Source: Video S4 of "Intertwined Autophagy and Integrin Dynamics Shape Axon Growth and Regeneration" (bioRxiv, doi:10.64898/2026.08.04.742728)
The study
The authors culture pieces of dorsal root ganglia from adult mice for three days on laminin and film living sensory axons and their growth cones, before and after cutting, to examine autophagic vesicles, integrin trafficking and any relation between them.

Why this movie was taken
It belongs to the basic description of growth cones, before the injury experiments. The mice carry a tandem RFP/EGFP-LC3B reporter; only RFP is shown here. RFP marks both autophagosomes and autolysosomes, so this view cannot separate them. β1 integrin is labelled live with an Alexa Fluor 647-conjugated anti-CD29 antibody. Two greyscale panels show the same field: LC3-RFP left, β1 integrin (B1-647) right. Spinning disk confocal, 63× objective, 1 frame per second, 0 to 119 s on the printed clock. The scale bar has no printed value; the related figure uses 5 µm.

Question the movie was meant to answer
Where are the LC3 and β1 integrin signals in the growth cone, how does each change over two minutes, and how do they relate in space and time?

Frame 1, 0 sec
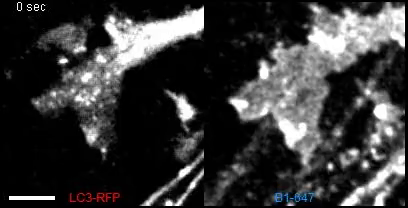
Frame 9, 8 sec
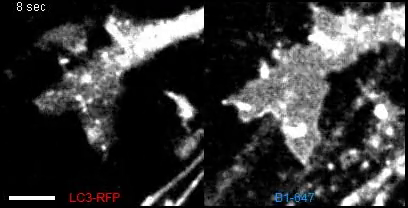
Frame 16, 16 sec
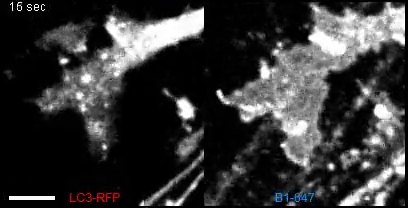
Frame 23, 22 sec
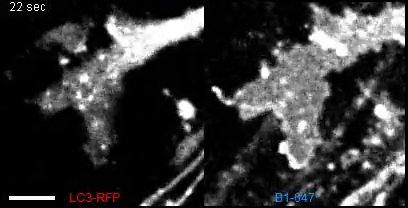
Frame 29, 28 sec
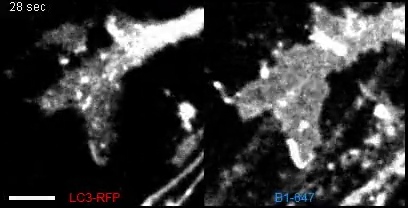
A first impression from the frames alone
The fixed marginal β1 spot has a faint cap pointing outward to the fixed LC3 spot, as if LC3 sits at the end of a β1-positive stub. Seen: the β1 spot is bottle-shaped throughout, with a bright body on the edge and a dimmer cap projecting outward. The LC3 spot lies on that same outward side, close to the cap when the panels are compared by eye. Both hold position while the rest of the lobe's edge is rebuilt. Inference: the LC3 signal may occupy a short β1-coated protrusion, a retraction-fibre swelling, an extruded vesicle or a shed body at an anchor site. This is more specific than two neighbouring spots. Panel registration is uncertain, and stuck debris or autofluorescence remains possible.

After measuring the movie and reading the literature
LC3 spot sits on a β1-integrin-bearing stub
At the edge of one sensory growth cone, a nearly motionless LC3 (autophagy marker) spot lies on the dim outer end of a bright β1 integrin body, and one process in one other movie shows a similar order of signals, but what the structure is remains untested.

Untested first: no membrane dye, bleaching, GFP channel or empty channel exists here, so neither the nature of the LC3 spot nor membrane continuity can be shown. The one test of linkage possible, whether LC3 and the β1 cap move or flicker together beyond drift, found nothing.

What is seen is nevertheless clear. The first reader described a bottle-shaped β1 integrin spot at a growth cone's margin, with a dim cap pointing to a fixed LC3 spot, and could not align the panels. They can be aligned from the movie itself, because moving parts of the cell change in both channels; three regions agree on one panel pitch, although a fourth and some half-movie estimates differ by one to several pixels. With that alignment the LC3 spot falls on the cap, 0.15 µm outside its centre and 1.3 µm outside the bright β1 body. Overlap and close abutment cannot be told apart.

The cap is not merely blur: the β1 profile has a shoulder in 98 of 120 frames, and a second component improves the fit in all six time bins. Spill-over is too small to explain it, though it may contribute. A faint LC3 thread, above both flanks in every frame, runs from lobe to spot through the β1 body. LC3-RFP also enters this growth cone's thin β1-bright filopodium, so a protrusion can carry such signal. The simplest reading is an LC3-rich compartment at the end of a short β1-coated protrusion.

Against it, the spot drifts more like the neighbouring dim LC3 patch than like the β1 body, so the patch may own it; debris also remains possible.

A similar order occurs once more. In Video S21 (rapamycin), one side process carries a bright β1 body, then dimmer β1, then LC3 near the tip, with similar spacing; that spot moves about 0.6 µm and dims at the end. Video S3 shows none. This is two objects in three two-channel movies: worth counting, not a frequency.

The paper prints this spot without comment in Fig. 1D, where its merge agrees with my alignment, and reports autolysosomes in filopodia and close LC3-β1 neighbours in general terms. Fig. 10, linked to S21, was not opened. The nearest known work I opened finds LC3 bodies in integrin-bearing retraction fibres of glioblastoma cells; integrin on static migrasomes and autophagosomes at fly filopodial tips are also known. What is left as new is the arrangement on an adult sensory axon. Its cause and purpose are untested.

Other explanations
1. Extruded or shed body, or migrasome-like swelling on a retraction fibre, about 15%. For: nearly fixed, on a β1-bearing stub. Against: a thread still joins it; no formation or release in two minutes; no tetraspanin marker.
2. Spot belongs to the neighbouring dim LC3-positive patch (another cell or process), about 13%. For: matching drift and an outward LC3 tail. Against: persistent thread to the lobe; the tail fades.
3. Stuck fluorescent debris or autofluorescence, about 10%. For: immobile; S3 has a fixed red dot on bare substrate. Against: the thread, different shapes in the two channels, the S21 object.
4. Channel bleed-through, about 2%. 647 into RFP: β1 debris at 210 gives 0.1. RFP into 647: moving LC3 puncta raise β1 by 0.08 of their contrast; the dim patch slope is 0.19. That predicts about 20-55 grey from the spot against 115-170 in the cap, so bleed may contribute part of it. (A second reference, the ovoid body, gave a negative slope and is uninformative; checks.)
5. Cap is only blur of the saturated body: disfavoured by shoulder and two-component fit.
6. Misregistration: the authors' merge agrees with the order, but overlap and abutment are not resolved.

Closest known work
Nearest opened: PMC10826056 (in part): LC3B-positive autophagosomes, with tandem LC3, and integrin α5 in retraction fibres and migrasomes of glioblastoma cells. Same: LC3 bodies in integrin-bearing fibres. Differs: tumour cells, many structures, migrasome markers.
PMC5674152 (opened in passages): active α5β1 under stationary migrasomes. Same: immobile β1 body on a fibre. Differs: no LC3, no growth cone.
PMC7067798 (opened in part): autophagosomes form at bulbous tips of Drosophila photoreceptor filopodia, followed by collapse. Same: autophagic marker at an axonal filopodium tip. Differs: no integrin, transient, in vivo.
PMC3283487 (search result only): β1 adhesion remodelling in growth cones.
PMC5458201 (search result only): paxillin targeted to autophagosomes in breast cancer cells.
Left as new: only the static order of bright β1 body, dim β1, then LC3 on an adult sensory axon, in two objects. Searches 29-31 gave no matching title or abstract opening.

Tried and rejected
Static registration by edges or intensity was inconsistent between regions, because LC3 and β1 fill the cell differently. My first two-component fit had parameters in the wrong order and was discarded; corrected in a check. LC3-cap co-movement is not evidence of linkage: it vanishes after detrending, and intensities do not co-vary. In S21, off-axon β1 bodies were checked for LC3 cargo: most have mean red near 20-30, as leakage (slope 0.16) would give, so I make no claim from them. S9 carries track overlays and was not used. A count of β1 processes with and without LC3 tips in S3 and S21 was not made, so no frequency or chance level is given.

